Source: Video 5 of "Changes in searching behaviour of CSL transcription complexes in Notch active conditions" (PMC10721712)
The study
The authors image single molecules of the transcription factor CSL, its co-activator Mastermind and its co-repressor Hairless in nuclei of dissected third-instar Drosophila larval salivary glands, which have large nuclei with polytene chromosomes. They track the molecules with Notch signalling off or on.

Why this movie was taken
It is the Mastermind recording with Notch on. Notch is switched on ectopically by driving a constitutively active form (UAS-NΔECD) with 1151-Gal4. Mastermind carries a HaloTag inserted in its own gene and is sparsely labelled with the red dye ligand TMR (50 nM), so that bright spots in this single greyscale panel should be individual labelled molecules. Illumination is continuous (561 nm laser), with 50 ms exposure per frame. The field is focused around one nucleus; its edge is not marked. The printed clock runs from 0 to 50 sec; scale bar 10 µm, pixel size about 110 nm.

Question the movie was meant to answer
How do single Mastermind molecules behave in the nucleus when Notch is active: where do they appear, how long do they last, and how do they move?

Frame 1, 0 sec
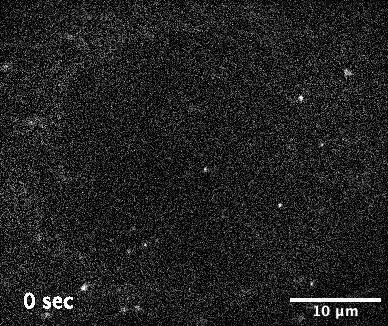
The system is Notch-driven transcription in a salivary gland cell, whose large nucleus holds polytene chromosomes, with many aligned DNA copies of each locus. NΔECD lacks the extracellular domain, so it should be cleaved without ligand and keep supplying the intracellular domain, NICD. From other work, NICD enters the nucleus and joins CSL on DNA. Together they form the groove that Mastermind binds, and Mastermind then recruits the acetyltransferase CBP/p300; without NICD, CSL can instead carry Hairless and repress. The movie asks whether Mastermind stays on chromatin or visits briefly.

At time zero, roughly a dozen labelled Mastermind molecules stand out, scattered singly with no obvious concentration at one locus. Sparse labelling means most Mastermind is probably unseen. A fast, freely diffusing protein would smear into background in 50 ms, so the compact spots are probably slow or chromatin-bound; earlier tracking in this tissue separates bound Mastermind (about 0.01 µm²/s) from a mobile fraction (about 0.25 µm²/s) that could still look compact in one exposure (PMC11087053). The faint haze is strongest on one side and curves around a darker oval roughly 30 µm across. The haze is probably cytoplasm and the oval the nucleus, so the broad signals beyond its margin are probably not nuclear Mastermind. One frame cannot show residence time or movement.

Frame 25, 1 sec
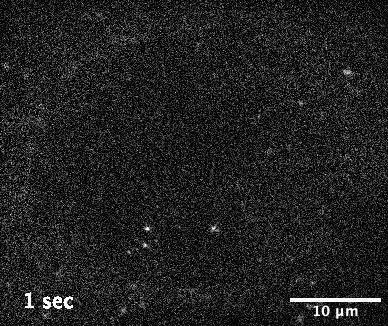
Mastermind is behaving as a mixed population: some molecules hold one place for about a second while others visit or wander. One compact molecule below the middle of the field stays put throughout. A second becomes visible about 1.6 µm above it about halfway through and remains, and a third then settles roughly 7 µm to its right. A dimmer molecule about 2 µm to the other side of the first also holds its place from the start. Such confinement fits chromatin binding, probably through CSL–NICD, although neither partner nor DNA is visible.

The sharp spot near the centre is lost within a fraction of a second, and its neighbour shifts and fades. On the haze-side half, successive spots step about 1.5 µm in roughly 0.6 s, then vanish; this may be one mobile molecule sampling the nucleoplasm, but different molecules are possible. A long-held spot opposite the haze dims sharply by the end. Loss could mean release, movement out of focus, or dye bleaching or blinking, so these durations are not yet residence times. At least three held molecules lie within about 2 µm of the first one, so a locus that gathers Mastermind is possible, though chance proximity is not excluded.

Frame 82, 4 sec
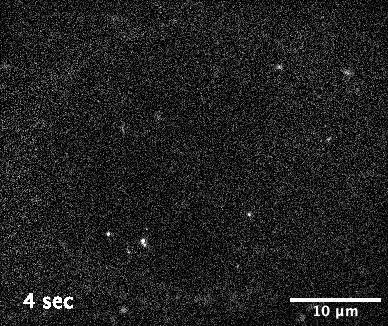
Mastermind now shows dwells of several seconds alongside much shorter visits, which supports chromatin binding for part of the population. The compact molecule below the middle holds its place from the start to about 4 s, as does the dim one about 2 µm from it. Their upper neighbour stays about 3.5 s, and the one settled to the right is lost by about 2.6 s. Another molecule appears farther right at about 2.5 s and remains, whereas one near the centre holds for only about a second from 3 s. An elongated smear on the haze side is probably a molecule moving during the exposure.

A new molecule is held for only about 0.3 s between the upper and lower pair. Just before 4 s the upper neighbour disappears, and within 0.1 s a similarly bright molecule lies within about 0.5 µm of the lower one. If it is the same molecule, it has moved about 1.3 µm and been recaptured; a separate arrival is equally possible. These close arrivals modestly favour a place that captures Mastermind repeatedly. A Notch-target hub is possible, but chance and an unidentified locus leave it open. Bleaching may still shorten these dwells.

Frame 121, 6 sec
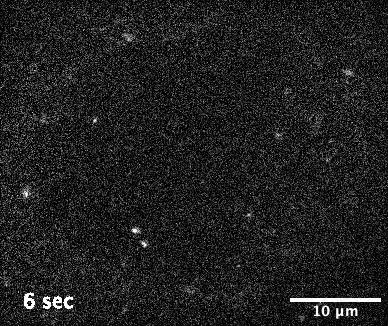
Mastermind is returning to one small chromatin neighbourhood while other molecules come and go elsewhere, which strengthens the hub idea without proving it. The compact site below the middle has now been occupied at every sampled moment for about 6 s. Its bright partner is lost by roughly 4.7 s, leaving the dimmer original; the site then brightens and elongates by about 5.4 s, and by 6 s a separate molecule lies just under 2 µm above it. A second molecule probably joined the site, though recovery from blinking or a focus shift could look similar. Several CSL–NICD sites on aligned polytene copies could explain such repeated capture.

Elsewhere, the molecule to its left holds for over a second, shifts about half a micrometre and is gone by 5.7 s, perhaps loosening before release or moving with its chromatin. The molecule farther right has stayed about 3.5 s but dims. A new one in the upper haze-side half holds for about a second.

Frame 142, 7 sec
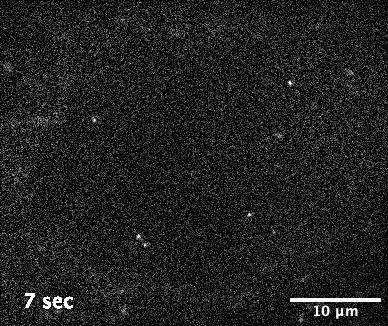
Mastermind keeps arriving in the same chromatin neighbourhood, now along a short line. The long-occupied lower site is still filled at about 7 s, and its upper partner holds position for nearly a second. Just before 7 s a third molecule appears between them, so three are briefly lined up over just under 2 µm; then the upper one is lost. Because all three coexist, this is a replacement, not one molecule sliding toward the lower site. The line could be a Notch-responsive band across the aligned polytene copies, each copy offering CSL–NICD sites, but no locus is marked and three molecules are few.

Elsewhere, the molecule farther right is bright again after about 4.5 s, so its earlier dimming was probably fluctuation, not progressive loss. Shorter visitors persist too: one near the upper edge lasts about half a second, shifting roughly 0.5 µm before fading, and a diffuse smear at the haze side is caught only once, probably a mobile molecule passing through.

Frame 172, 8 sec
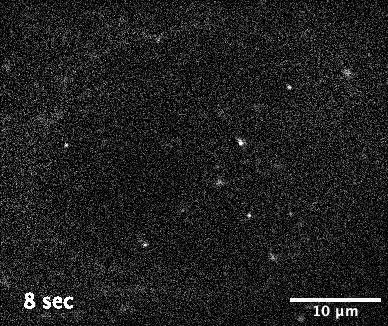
Mastermind's stable and transient populations now separate more clearly. The lower site of the hub candidate stays occupied, about 8.5 s since the start, and the molecule farther right has held one position for about 6 s. Such dwells suit Mastermind held on chromatin, probably through CSL–NICD, although one site could hide an exchange of molecules.

The line of molecules does not persist. The lower site's neighbour, about 1 µm away, fades within half a second to a weak trace, and a visitor a few micrometres above is caught only once. Repeated capture remains possible, but the hub evidence is no stronger.

Elsewhere, two bright molecules appear near the centre late in the interval; one keeps its place for a quarter-second while the other dims and blurs, probably by moving or leaving focus. In the upper part opposite the haze, Mastermind disappears, then returns within a micrometre about a second later. Dye blinking, refocusing or a new arrival could each explain this, so disappearance alone cannot be read as release.

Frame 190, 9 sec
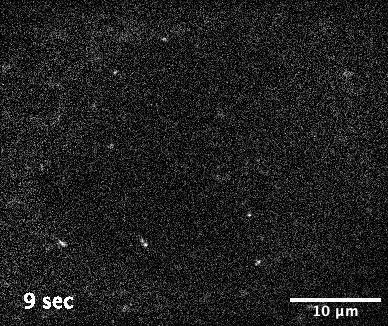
Many visible Mastermind molecules turn over within about a second, while at least three sites stay filled. The lower site of the hub candidate, now occupied for about 9.5 s, stretches over roughly half a micrometre late in the interval. A second molecule probably landed beside the first, modestly favouring repeated capture, although local chromatin motion could also elongate the signal. The molecule farther right keeps its place, now for about 7 s, and a dim molecule near the centre has held one point since about 8 s.

The brighter of the two central molecules is held for a further 0.3 s, then lost within about 0.15 s. Such abrupt loss fits release or single-dye bleaching, and cannot separate them.

On the haze side, one molecule holds for at least 0.6 s before vanishing. Another dwells about 0.3 s and is lost as one appears nearly 3 µm away and holds equally long. A fast hop between brief binding sites is possible, but separate molecules are at least as likely. Late arrivals low on the haze side and toward the lower right show that new capture continues.

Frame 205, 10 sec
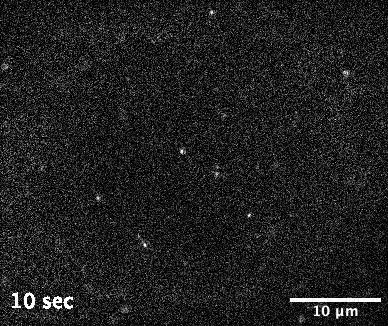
Mastermind keeps probing chromatin briefly around a few sites that stay filled. The hub candidate's lower site has now been occupied for about 10 s, the molecule farther right for nearly 8 s, and the dim molecule near the centre for about 2 s. A dim companion flickers about 0.6–1.2 µm from the lower site while the bright molecule keeps its place. This favours a second, loosely held molecule over local chromatin motion as the cause of the earlier stretching, and modestly supports repeated capture.

Elsewhere, dwells are shorter. The elongated haze-side molecule disappears within about 0.1 s, and the lower-right one within half a second. Between the haze and the hub candidate, Mastermind appears, vanishes for roughly 0.3 s, then returns to almost the same point. Dye blinking or refocusing is probable, though rapid rebinding or a replacement at that site could look the same. Another haze-side molecule stays about half a second before loss, while new molecules settle near the centre and upper edge, so capture and loss continue side by side.

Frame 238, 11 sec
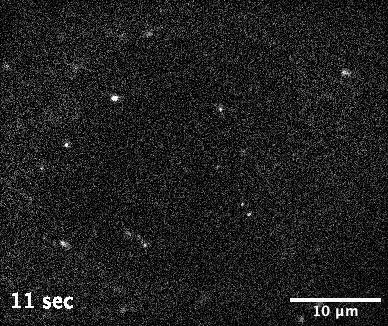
Mastermind again lines up at the hub candidate: late in the interval, two faint molecules join the lower site along a line just over 2 µm long. The lower site itself has stayed filled for almost 12 s. This second alignment strengthens repeated capture at a Notch-responsive band, though it remains unmarked. The molecule farther right, held for over 9 s, also gains a neighbour about 1.3 µm away, so clustering may not be unique to one site.

Between haze and hub, one Mastermind creeps nearly 1 µm in about 0.8 s, pauses, then disappears. The long-held sites stay still, so this is not drift of the whole nucleus; local chromatin motion or weakly bound exploration is probable.

On the haze side, Mastermind vanishes for at least 0.25 s, then reappears at the same point and holds for over half a second. Blinking of a bound molecule is probable, but rebinding is possible. The central molecule is lost after at least half a second.

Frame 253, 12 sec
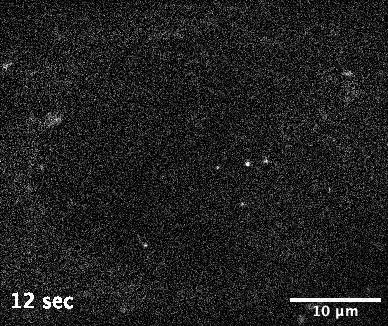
Mastermind's second long dwell ends: the molecule farther right, held at one point since about 2.5 s, smears over roughly half a micrometre and is lost in one step at about 12.3 s. That is nearly 10 s of occupancy. Its dimmer neighbour, about 1.3 µm away, stays, so the loss is not a local focus shift. Loosening before release or a second molecule passing could explain the smear; bleaching could explain the loss. At the hub candidate the outer faint companion vanishes within about 0.1 s, leaving the lower site filled after more than 12 s with a weak trace beside it.

A different group forms near the centre. One Mastermind appears early and holds for at least 0.6 s, between the dim molecule held since about 8 s, roughly 3.5 µm away, and a late arrival about 2 µm to its other side. These distances suit separate chromatin sites better than one locus, so Mastermind probably engages several places.

Elsewhere, haze-side molecules are lost within about 0.2 s, and another flares briefly between haze and centre. Release, defocus and bleaching remain indistinguishable.

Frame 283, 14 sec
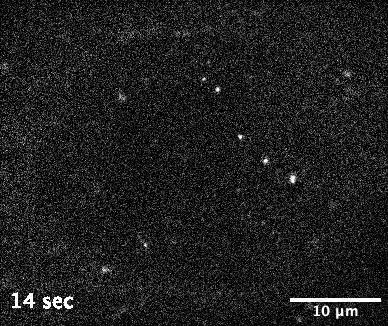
Mastermind turns over around the one long-held site. The dim molecule near the centre, held since about 8 s, shines about twice as brightly from 12.2 s and is then lost in a single step at about 13.1 s, ending a dwell of 5 s. One molecule moving into focus before release or bleaching fits this better than two leaving together. The molecule beside the recently emptied right-hand site flickers out near 13 s, returns weakly, then leaves at most a faint trace after about 2 s. The hub candidate's lower site stays filled beyond 14 s, with a faint companion beside it.

The central group also turns over: one molecule shifts about half a micrometre, its signal splits or stretches, and it is lost by about 13.4 s, as if loosening before release. Its neighbour away from the haze stays throughout. A new Mastermind above holds one place for over a second, and two more settle late.

Farther out, a bright molecule moves about 1 µm in 0.25 s and disappears; another flares just over 1 µm away at 14 s. Five molecules then form a chain nearly 15 µm long, perhaps along a polytene arm, but their staggered arrivals suggest independent capture.

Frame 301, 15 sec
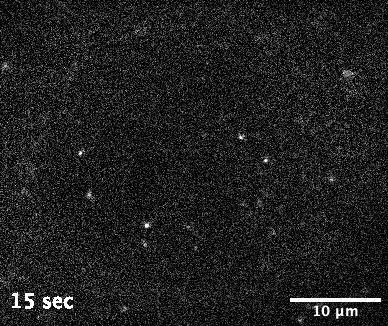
Mastermind's chain comes apart one molecule at a time, which supports independent capture over a shared structure releasing together. The bright molecule at the chain's outer end fades within about 0.3 s, one toward the other end is lost soon after, and its faint neighbour goes last, while the two middle molecules hold position for the whole interval of nearly a second.

At the hub candidate, Mastermind still fills the lower site after about 15 s, with a faint companion recurring within roughly half a micrometre. A bright molecule then appears about 2 µm above, close to where earlier upper partners settled. That recurrence modestly revives the repeated-capture idea, though the lower site dims as the new molecule appears, so a jump by one molecule or its companion cannot be wholly excluded.

Two more molecules appear late on the haze side. Below the chain, another shifts about half a micrometre and is lost within 0.5 s, probably a weakly held visitor.

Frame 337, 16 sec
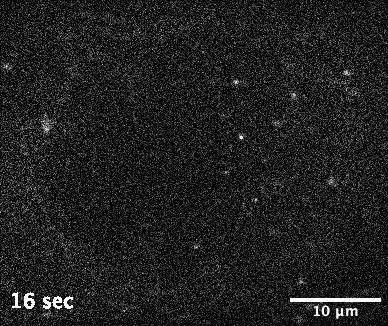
Mastermind leaves both hub-candidate positions, ending the longest dwell seen so far. The lower site regains brightness while its upper partner, about 2 µm away, is still present; this argues against the jump I left open and favours two separately held molecules. The upper is lost by about 16.5 s and the lower within the next 0.3 s. Nearly simultaneous loss could mean shared release or a local focus shift, but bleaching is equally plausible after 16 s of illumination, unless unseen exchange had renewed the dye.

Of the two surviving chain molecules, one is lost after about 16.3 s while the other stays fixed, so the whole nucleus has not drifted. Above them, a newcomer's signal shifts by 0.5–2 µm between sightings, probably weakly bound exploration or successive molecules. Its neighbour disappears, returns to nearly the same point within about 0.6 s, then shifts; blinking or rapid rebinding could explain this. Two haze-side molecules are lost within 0.3 s, consistent with brief visits.

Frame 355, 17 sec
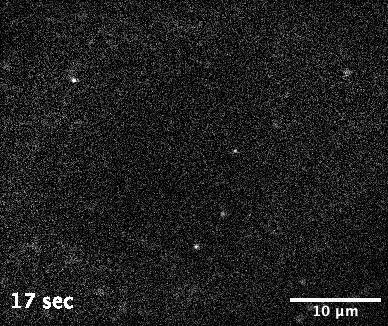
Mastermind exchanges between neighbouring positions while a few molecules stay bound. The brightest molecule, near the centre on the side away from the haze, holds its place until about 17.6 s. By then a second has appeared roughly 1.5 µm away, and 0.15 s later only the second remains. Because both are briefly visible together, this is arrival followed by loss, not a jump. One chromatin region could offer several binding sites, but chance proximity is equally possible.

Above it, a molecule broadens, shifts about 0.75 µm and is lost within 0.3 s. Its neighbour vanishes, returns at nearly the same point, then moves about 1 µm and fades. A third blurs and shifts similarly before loss, which suggests weakly held Mastermind loosening before release, although defocus remains possible.

Below, a compact molecule that settled at about 14.6 s has now held one point for over 3 s, and another arrives nearby and stays at least 0.3 s. A bright newcomer also appears on the haze side, but it lies on the hazy rim around the nucleus and may not be nuclear.

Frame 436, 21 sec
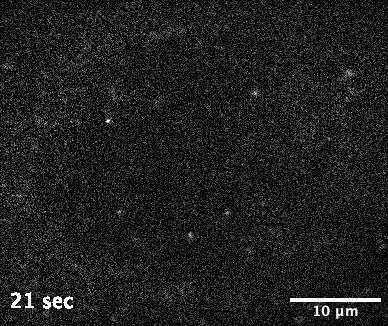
Mastermind keeps binding for seconds at a few places while most other molecules turn over in about a second or less. The compact molecule below the middle holds its position until about 20.4 s, nearly 6 s after it settled at 14.6 s, and is lost by about 21.1 s. A molecule then settles roughly 1.5 µm away, either a short relocation or a separate capture.

To its right, Mastermind shifts about half a micrometre, disappears, and is seen again near the original point at about 20.4 and 21.8 s. Repeated capture at one chromatin site could explain this, as could dye blinking or defocus.

Higher up, an especially bright molecule holds for about 1.3 s before loss; tight focus or two labelled molecules could explain its brightness. The bright molecule on the haze-side rim is also lost, by about 19.1 s. Between haze and centre, a dim molecule settles at about 20.8 s and keeps one point for the last second, and a brighter one appears about 10 µm above it at 21.7 s. Continued fresh arrivals show that labelled Mastermind is not yet exhausted by bleaching.

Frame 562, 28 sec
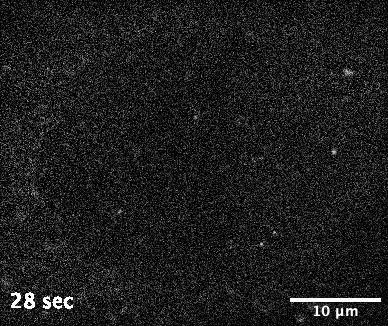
Mastermind again includes molecules held for several seconds, and it also comes back to the emptied hub candidate. A bright molecule high between haze and centre stays at one point from 21.7 s to about 26.6 s. Another near the centre keeps its place from 22.3 to 27.3 s, and a second arrives about 1.8 µm away at 26.1 s. Only the newcomer remains at 28 s, and their overlap of over a second argues against a jump. About 10 µm below the first, the dim molecule that settled at 20.8 s remains at the same point throughout. Such fixed positions fit chromatin binding, probably through CSL–NICD.

Near the former lower site of the hub candidate, a bright molecule is held for almost a second around 24 s, about 1 µm from that site. Another appears at 26.6 s for under half a second, nearly 2 µm from it. Both fall within about 0.3 µm of points where earlier partners sat, so repeated capture at one locus gains support, though no locus is marked.

Two haze-side molecules are held from about 25.6 to 27 s, then both are gone. Unseen exchange remains possible, and bleaching may still end dwells. Fresh arrivals at 28 s show that capture continues.

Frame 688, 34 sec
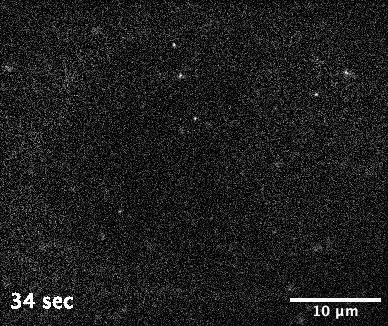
Mastermind's long-held fraction persists while briefer contacts turn over around it. Between haze and centre, the dim molecule that settled at 20.8 s keeps one point through 34 s, with only brief fades, so the site has been filled for over 13 s. Another above the centre, there since about 26 s, also stays, fading and then sharpening again. Small focus changes or dye fluctuation could cause this, so dimness need not mean release. These fixed positions suit Mastermind held on chromatin, though unseen exchange could maintain either. A third, peripheral site also stays filled, but it lies outside the darker oval of the nucleus and is probably not chromatin-bound.

Elsewhere, a pair low on the side away from the haze, nearly 2 µm apart, holds until 30 s and is lost by 31 s. Near the centre, successive sightings shift about 1 and 2 µm, then one point is held for over 2 s. One molecule may have explored before being captured, but a replacement is equally possible. Arrivals at 34 s show that binding continues.

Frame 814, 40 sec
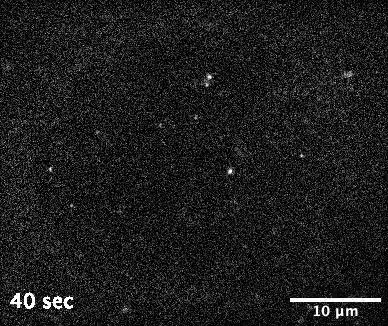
Mastermind returns to the hub candidate about 19 s after that place emptied. Two molecules appear there together at 36.2 s: a very bright one, held for about 0.7 s, within half a micrometre of where earlier upper partners sat, and a dimmer one, held for just over 3 s, within about 0.3 µm of the earlier near companion. The former lower site itself stays empty. Repeated capture by one chromatin region, perhaps a Notch-responsive band, is now better supported, although no locus is marked.

Elsewhere a few molecules stay while others turn over. The dim molecule between haze and centre still holds its point at 40 s, fading only briefly, so that site has been filled for nearly 20 s. The one above the centre that arrived at about 26 s also persists, dim and fluctuating. Unseen exchange could sustain either.

Two molecules higher above the centre, about 3.5 µm apart, hold still and are then lost within about 0.2 s of each other near 37 s. Other sites persist, so a shift of the whole nucleus is unlikely; separate releases, bleaching or a local focus change remain possible. A newcomer above the centre holds from 38 s and gains a companion within 1 µm at 40 s, so capture continues despite prolonged illumination.

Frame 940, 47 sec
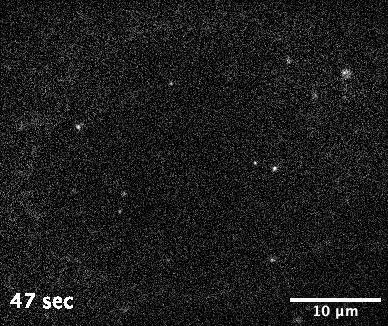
Mastermind's long-held set is being replaced, not simply lost. The molecule above the centre that arrived at about 26 s is lost at about 41.4 s, a dwell of roughly 15 s. The 38 s newcomer above the centre, which sheds its companion by 41 s, the bright molecule near the centre and one on the haze side all hold through 42 s, then go one after another between about 42.9 and 43.4 s. Staggered losses, while other sites stay filled, fit separate releases or bleaching better than drift or one focus shift.

Among newer arrivals, a dim molecule above the centre is held at one point from 41 to 47 s, and another between haze and centre from about 42.7 to 47 s. About 2 µm from the latter, the dim molecule that settled at 20.8 s still fills its site after 26 s, the longest occupancy so far. Such fixed positions suit chromatin binding, though unseen exchange could maintain them.

On the side away from the haze, Mastermind settles at about 44.6 s, dims by more than half for about 0.3 s near 46 s, then is bright again at the same point. Because the signal never quite disappears, refocusing or dye fluctuation is likelier than recapture. A very bright neighbour lasts about 1.4 s, a shorter contact.

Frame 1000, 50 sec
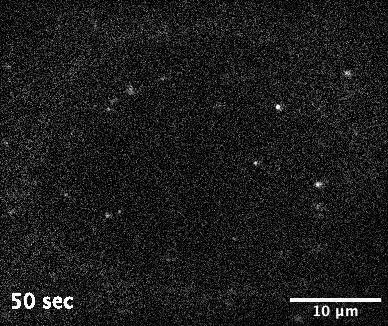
Mastermind ends the recording as it began, with a few molecules held for seconds and most others turning over. Between haze and centre, one of the pair lasts until about 49.2 s, while the dim one that settled at 20.8 s is still at its point at 50 s, when a newcomer lies just over 1 µm away. That site has been filled almost without a gap for about 29 s, the longest occupancy in the movie. One molecule held on chromatin could do this if its dye survived, but unseen exchange at one site could look the same.

On the side away from the haze, one of a pair about 2 µm apart keeps its place from 47 to 50 s, while its brighter partner is lost by 48 s, so even neighbours leave independently. The dim molecule above the centre is also gone by 48 s. Near the centre, Mastermind holds for about a second before loss. Farther out, it appears at 49 s, disappears, then is bright at nearly the same point at 50 s, from blinking, refocusing or recapture.

Fresh capture so late shows the labelled pool is not exhausted. Overall, Mastermind probably combines brief chromatin contacts with longer binding through CSL–NICD at scattered sites. One neighbourhood below the middle was revisited several times, but a dominant hub remains unproven.

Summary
In this salivary gland cell, constitutively active Notch should keep supplying NICD, which is known to join CSL on DNA and create the surface that Mastermind binds. Labelled Mastermind appeared as scattered molecules throughout the 50 s, mostly within a darker oval, roughly 30 µm across and rimmed by haze, that is probably the nucleus. Many were visible for less than about a second, some shifting or smearing before loss, while a few sites stayed filled for many seconds. The site below the middle was occupied from 0 to about 16.7 s and repeatedly gained neighbours within 2 µm; another to its right lasted from about 2.5 to 12.3 s. Five molecules formed a chain at 14 s, which came apart one molecule at a time by about 18 s. Later, a site above the centre was filled from about 26 to 41 s, and a dim site between haze and centre from 20.8 s to the end, about 29 s. New molecules were still arriving at 50 s, so capture continued while earlier molecules were lost.

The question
Partly. Mastermind appears at scattered sites, with no proven dominant hub. Its visible dwells range from under a second to many seconds. These are occupancies, not residence times, because bleaching and defocus can shorten them and exchange can lengthen them. Long-held molecules barely move, which fits chromatin binding, while others shift 0.5–1 µm before loss, as around 13–14 s. Fast-diffusing molecules are probably blurred out. Of visible tracks lasting at least 0.3 s, 13% outlast 3 s, against 7% for CSL and 5% for Hairless in sister Notch-on recordings. That is one nucleus each, with different labelling density, but the order agrees with published tracking, where Mastermind lasts up to 15 s (PMC11087053). DNA, CSL and the nuclear envelope are unmarked, and without a Notch-off Mastermind recording the movie cannot show which behaviour depends on Notch.

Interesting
1. Mastermind keeps returning to one neighbourhood below the middle. After its main site emptied at 16.7 s, bright molecules appeared around 24 s, 27 s and 36–39 s, within about half a micrometre of where earlier partners had sat. It has the densest set of arrivals within 2 µm, but counted as separate positions this only slightly exceeds chance. Confidence is good for recurrence, low for cause. Label a Notch target locus such as *E(spl)-C* and compare arrivals there with random positions, with Notch on and off.

2. Some Mastermind molecules shift about half a micrometre before disappearing. They may loosen into local exploration before release. Confidence is low, since defocus and successive molecules could mimic this. Track Mastermind with labelled histone in three dimensions, and test a mutant that cannot bind CSL–NICD.

3. One broad peripheral signal persists from 0 to 50 s, and a few fainter ones last many seconds. All lie outside the darker oval, so they are probably cytoplasmic dye aggregates or autofluorescence, not chromatin-bound Mastermind. A sister CSL recording also has persistent bright spots outside its nucleus, so they are probably not specific to Mastermind. Add a nuclear-envelope marker and image dye-treated glands lacking HaloTag.

